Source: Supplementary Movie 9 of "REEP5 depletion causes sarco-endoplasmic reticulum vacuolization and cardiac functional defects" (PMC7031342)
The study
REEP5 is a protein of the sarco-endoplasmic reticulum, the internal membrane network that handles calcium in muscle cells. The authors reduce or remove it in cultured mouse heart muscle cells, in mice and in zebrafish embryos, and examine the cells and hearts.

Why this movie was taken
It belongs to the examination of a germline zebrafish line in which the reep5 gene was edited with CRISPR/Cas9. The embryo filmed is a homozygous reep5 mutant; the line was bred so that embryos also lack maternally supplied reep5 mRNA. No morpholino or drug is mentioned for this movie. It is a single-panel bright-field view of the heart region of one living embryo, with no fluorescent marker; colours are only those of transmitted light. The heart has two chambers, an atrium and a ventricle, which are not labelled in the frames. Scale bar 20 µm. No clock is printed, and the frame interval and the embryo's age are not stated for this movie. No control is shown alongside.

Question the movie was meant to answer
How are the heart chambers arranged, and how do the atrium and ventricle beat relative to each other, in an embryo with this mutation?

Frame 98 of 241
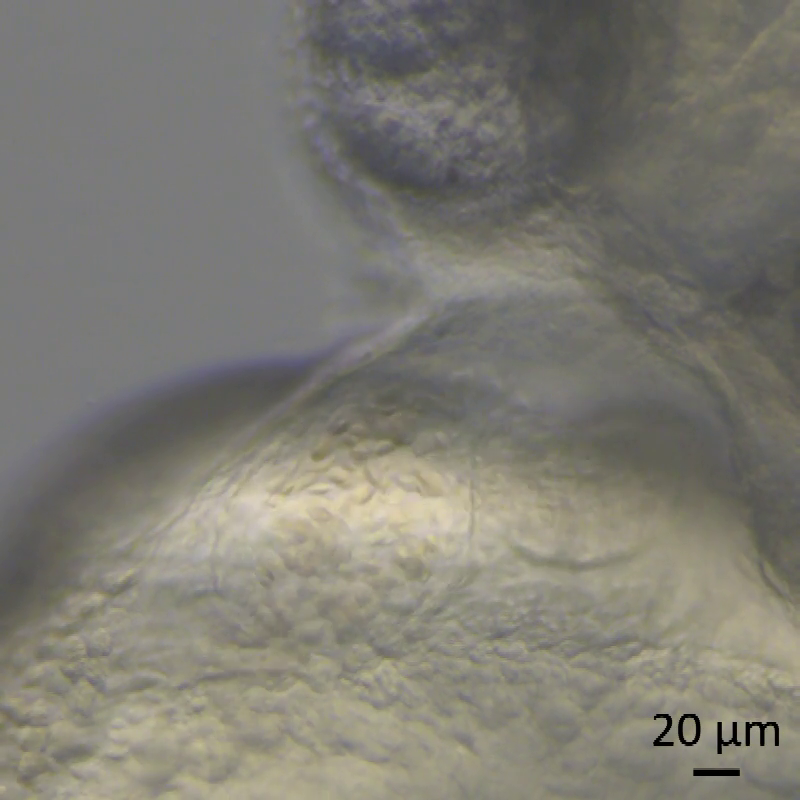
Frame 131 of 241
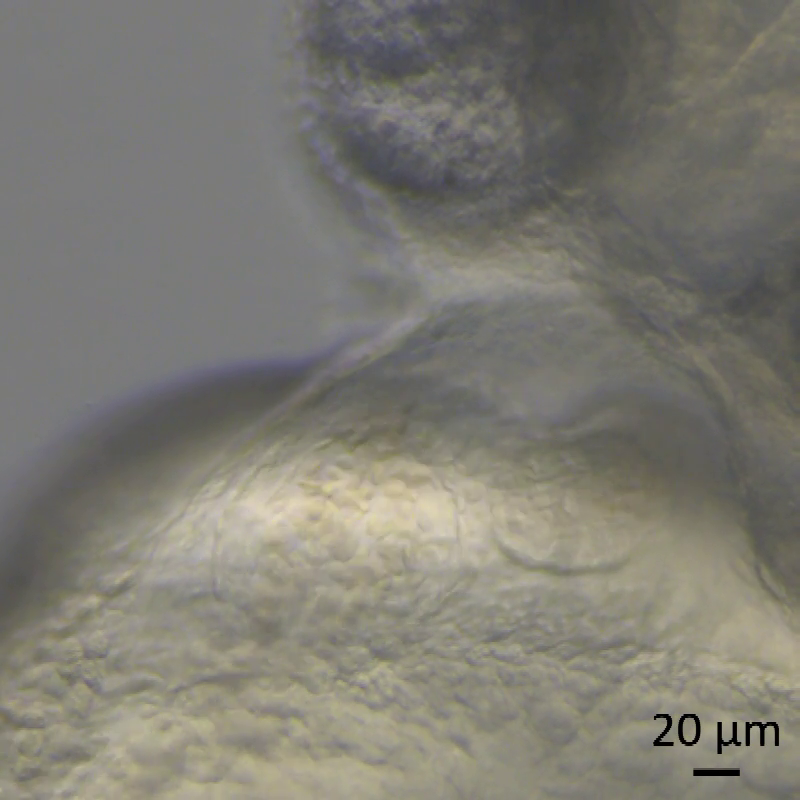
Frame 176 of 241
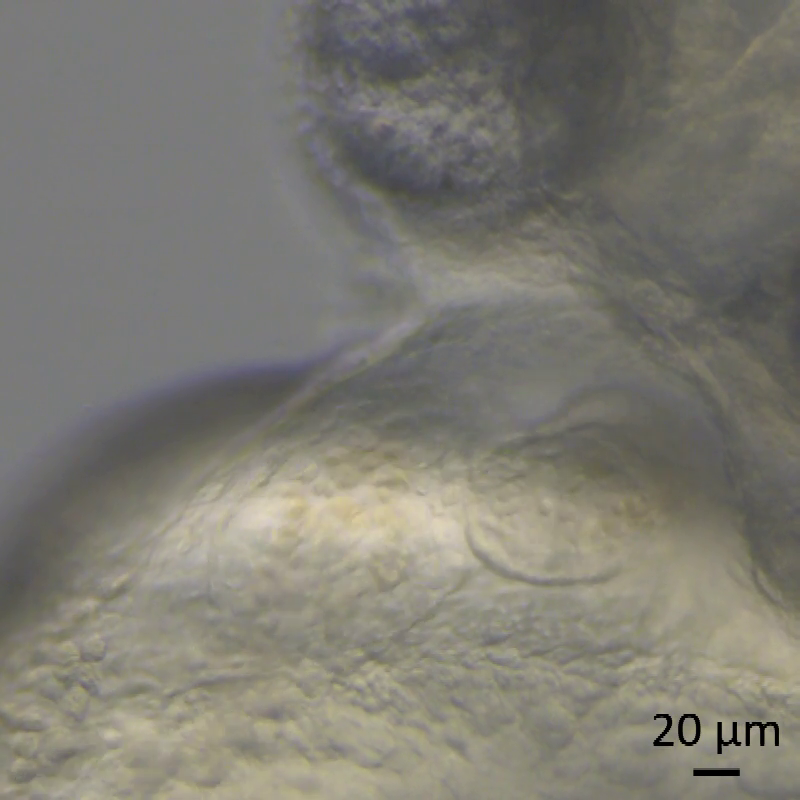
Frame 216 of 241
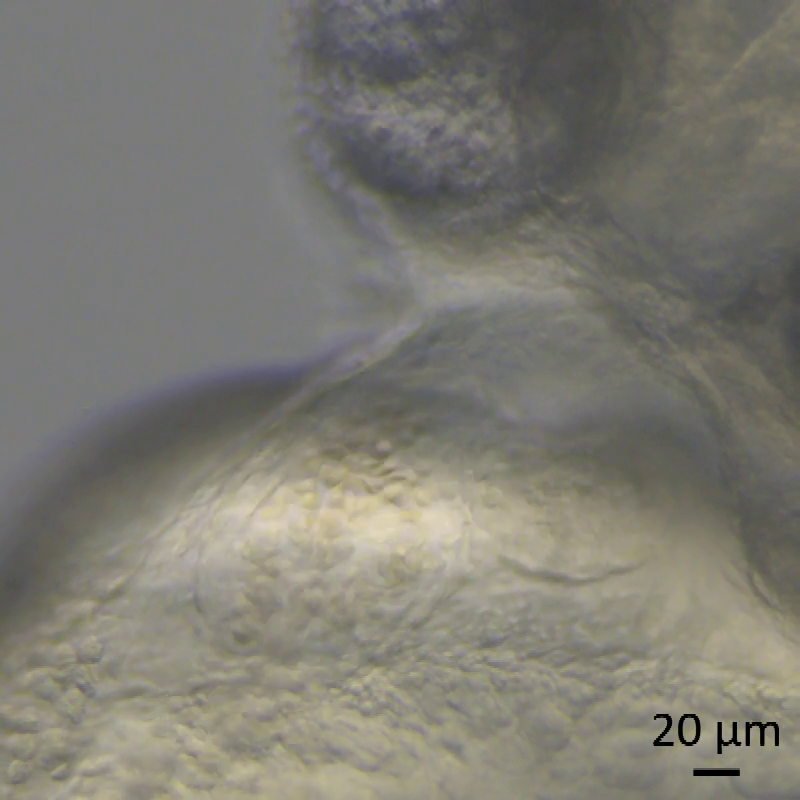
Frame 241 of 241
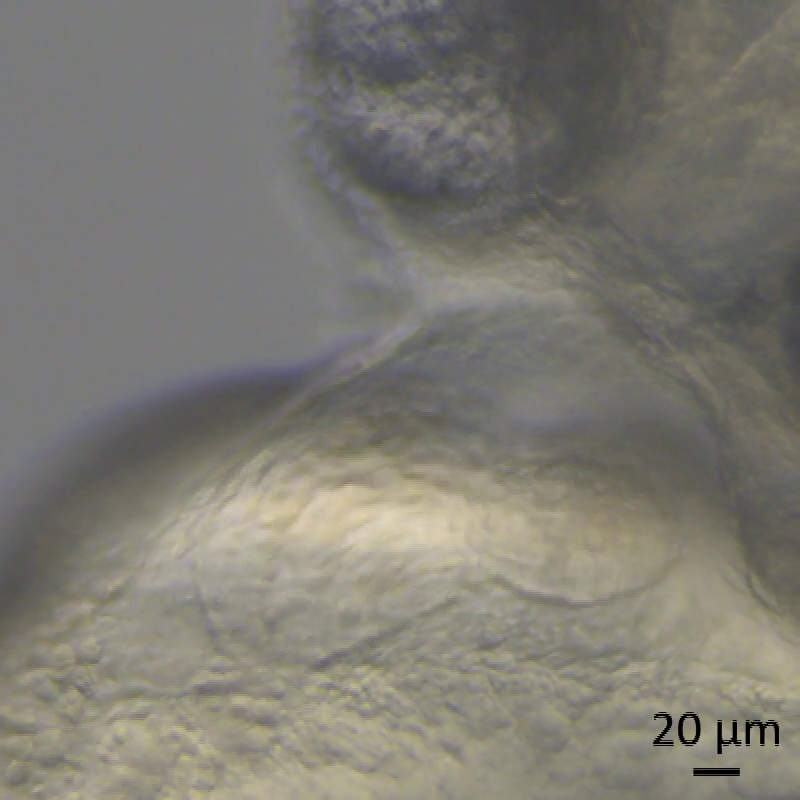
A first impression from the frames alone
The ventricle widens before atrial blood arrives, and the junction line goes with it. Seen: about 0.8 of the way through a cycle (28, 98, 110, 145, 227) the ventricle shows only a short arc of lower wall. At about 0.9 (76, 158, 193) a wider, rounder outline is visible, while the atrium is still packed with sharply resolved cells and the ventricle still looks cell-poor. The thin junction line is faint or absent in those later frames. The change is larger than the 'slight' outward motion in the notes. Known: atrial contraction is usually the main driver of filling in embryonic zebrafish ventricles. Inference: the mutant ventricle may recoil and draw in plasma first, so relaxation rather than atrial pressure opens the canal. That would imply quick calcium removal in ventricular cells despite reep5 loss. Alternatives are ventricular shape change without volume gain, the wall moving into focus, or backflow from the outflow tract.

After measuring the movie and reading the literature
Ventricle changes shape before the atrium empties
In one zebrafish embryo lacking reep5, in 20 of 20 beats the wall of the relaxing ventricle starts outward about one video frame before the atrium empties, but its upper side sinks in the averaged beat, so the movie shows a change of shape and does not prove that the ventricle sucks in blood.

No volume, pressure or calcium was measured here and no control movie is usable, so suction and any link to reep5 remain untested. What can be tested is timing and outline in one embryo.

The first reader proposed that the ventricle widens before atrial blood reaches it, perhaps by recoil. I sorted all 241 frames by position in the beat (period 11.7 frames). The lower ventricular wall starts outward soon after its most contracted position. It has covered about a quarter of its travel while the atrium is still full of sharp cells, and about two-fifths when atrial colour is only beginning to change. In 20 of 20 beats it leads ventricular reddening by 0.84 frame and atrial colour loss by 1.09 frames; at half-rise the leads are 0.58 and 0.73. The junction line fades in the same window. Duplicate frames and drift do not explain this.

Three details change the meaning. First, in the averaged beat the ventricle becomes longer and more pointed, not rounder, while its upper-right dome sinks. Second, the atrium's left and lower edges move outward at the same time, and its cells, almost at rest a moment earlier, move again. Third, "before blood arrives" is too strong: cell-like texture in the ventricle rises at about the time the wall moves, while static yolk does not change. That last result also counts against my own emphasis on shape, since it suggests some early inflow.

The mutant with added morpholino (Movie 10) shows a related change in its averaged beat. The apex lengthens and the ventricle's height falls from about 134 to 95 pixels, by eye, with a slight reddening before the atrium empties. Growth along one axis is therefore poor evidence of volume gain. The two controls cannot be scored because images repeat and chambers overlap, and the 1X-injected embryo is unresolved.

My reading is ordinary early diastole: relaxation (inferred) lets the ventricle reshape, some blood moves early, and the atrium supplies most filling. Suction, a push from upstream, or unseen early atrial contraction may each contribute. The calcium inference has no support.

Figure 8, the text passages and the review file contain nothing on filling order. The principle is in print: an embryonic zebrafish study names early filling by ventricular suction before the atrial wave, and adult Doppler finds a small early and a large atrial wave. What remains new is the visible shape step, in two embryos without a control.

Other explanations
1. Suction filling (the reader's idea). For: cells restart and ventricular texture rises as the wall moves out. Against: upper wall moves in, and in Movie 10 the ventricle thins as it lengthens; the atrium's edges expand and do not shrink. About 0.45 as a contributor; untested by volume.

2. Push from upstream (sinus venosus or inflow-end contraction, out of view) distending both chambers. For: left and lower atrial edges move outward with the ventricle and atrial cells restart. Against: no inflow-end contraction was seen, and a sinking dome is not expected from distension alone. About 0.2.

3. Wall rotating or moving into focus. For: one plane; the arc lengthens and sharpens. Against: continuous edge tracks of lower wall, right end, AV groove and atrial edge. About 0.1 as sole cause; some out-of-plane motion is likely.

4. Atrial systole already begun out of plane. For: cannot be excluded in 2D; the lead is only about one frame. Against: atrial colour and cell sharpness nearly unchanged at 0.40 (4.14 against 4.56 at 0.28). About 0.15.

5. Backflow from the outflow tract. Not resolvable in this view; about 0.05.

6. Sampling or compression artefact. Rejected for the lower-wall lead: 20/20 beats, no duplicate frames.

(Rivals 1, 2 and 4 can coexist; the numbers do not sum to one.)

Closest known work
Nearest: PMC2773122 (PLoS Biol 2009; passages opened). In embryonic zebrafish it names an E wave, "early diastolic filling due to ventricular suction", separate from the A wave of atrial contraction. Same: order of events, stage of life, and proposed suction. Differs: about reversing flow and valve formation, not reep5; the passages read do not describe the outline change. What is left as new: only the lengthening with a sinking dome, in one embryo (and in the phase average of a second).

PMC5278526 (Dis Model Mech 2017; passages opened): adult zebrafish E and A waves, E/A 0.2-0.3 down to 0.06. Same: small early, dominant atrial phase. Differs: adults, inflow velocity.

PMC3751826 (PLoS One 2013; passages opened): flow model at 20-120 hpf, forward AV flow assigned to atrial contraction. Differs: no early relaxation phase in the passages read.

PMC8771564: seen as a search result only, not opened.

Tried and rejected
- Duplicate-frame and drift checks: no identical pairs in the main movie; slow drift removed.
- First stabilisation attempt ran out of memory; redone in grey.
- Cell motion by ensemble correlation: works when cells are slow (correlation up to 0.73), fails near the canal at 0.38-0.50, so inflow onset cannot be timed from cell velocity.
- Wall tracker unreliable at phase 0.64-0.76 (spread up to 19 px); not used.
- Upper-dome sinking, right-end motion and Movie 10 sizes are by-eye readings of phase averages, without per-beat counts.
- No full chamber area or volume measured.
- Controls: Movies 1 and 2 repeat images and the chambers are not separable. Movie 4 was phase sorted, but the lead could not be measured.
- The call budget was used up, so no further test could be run at the final check.

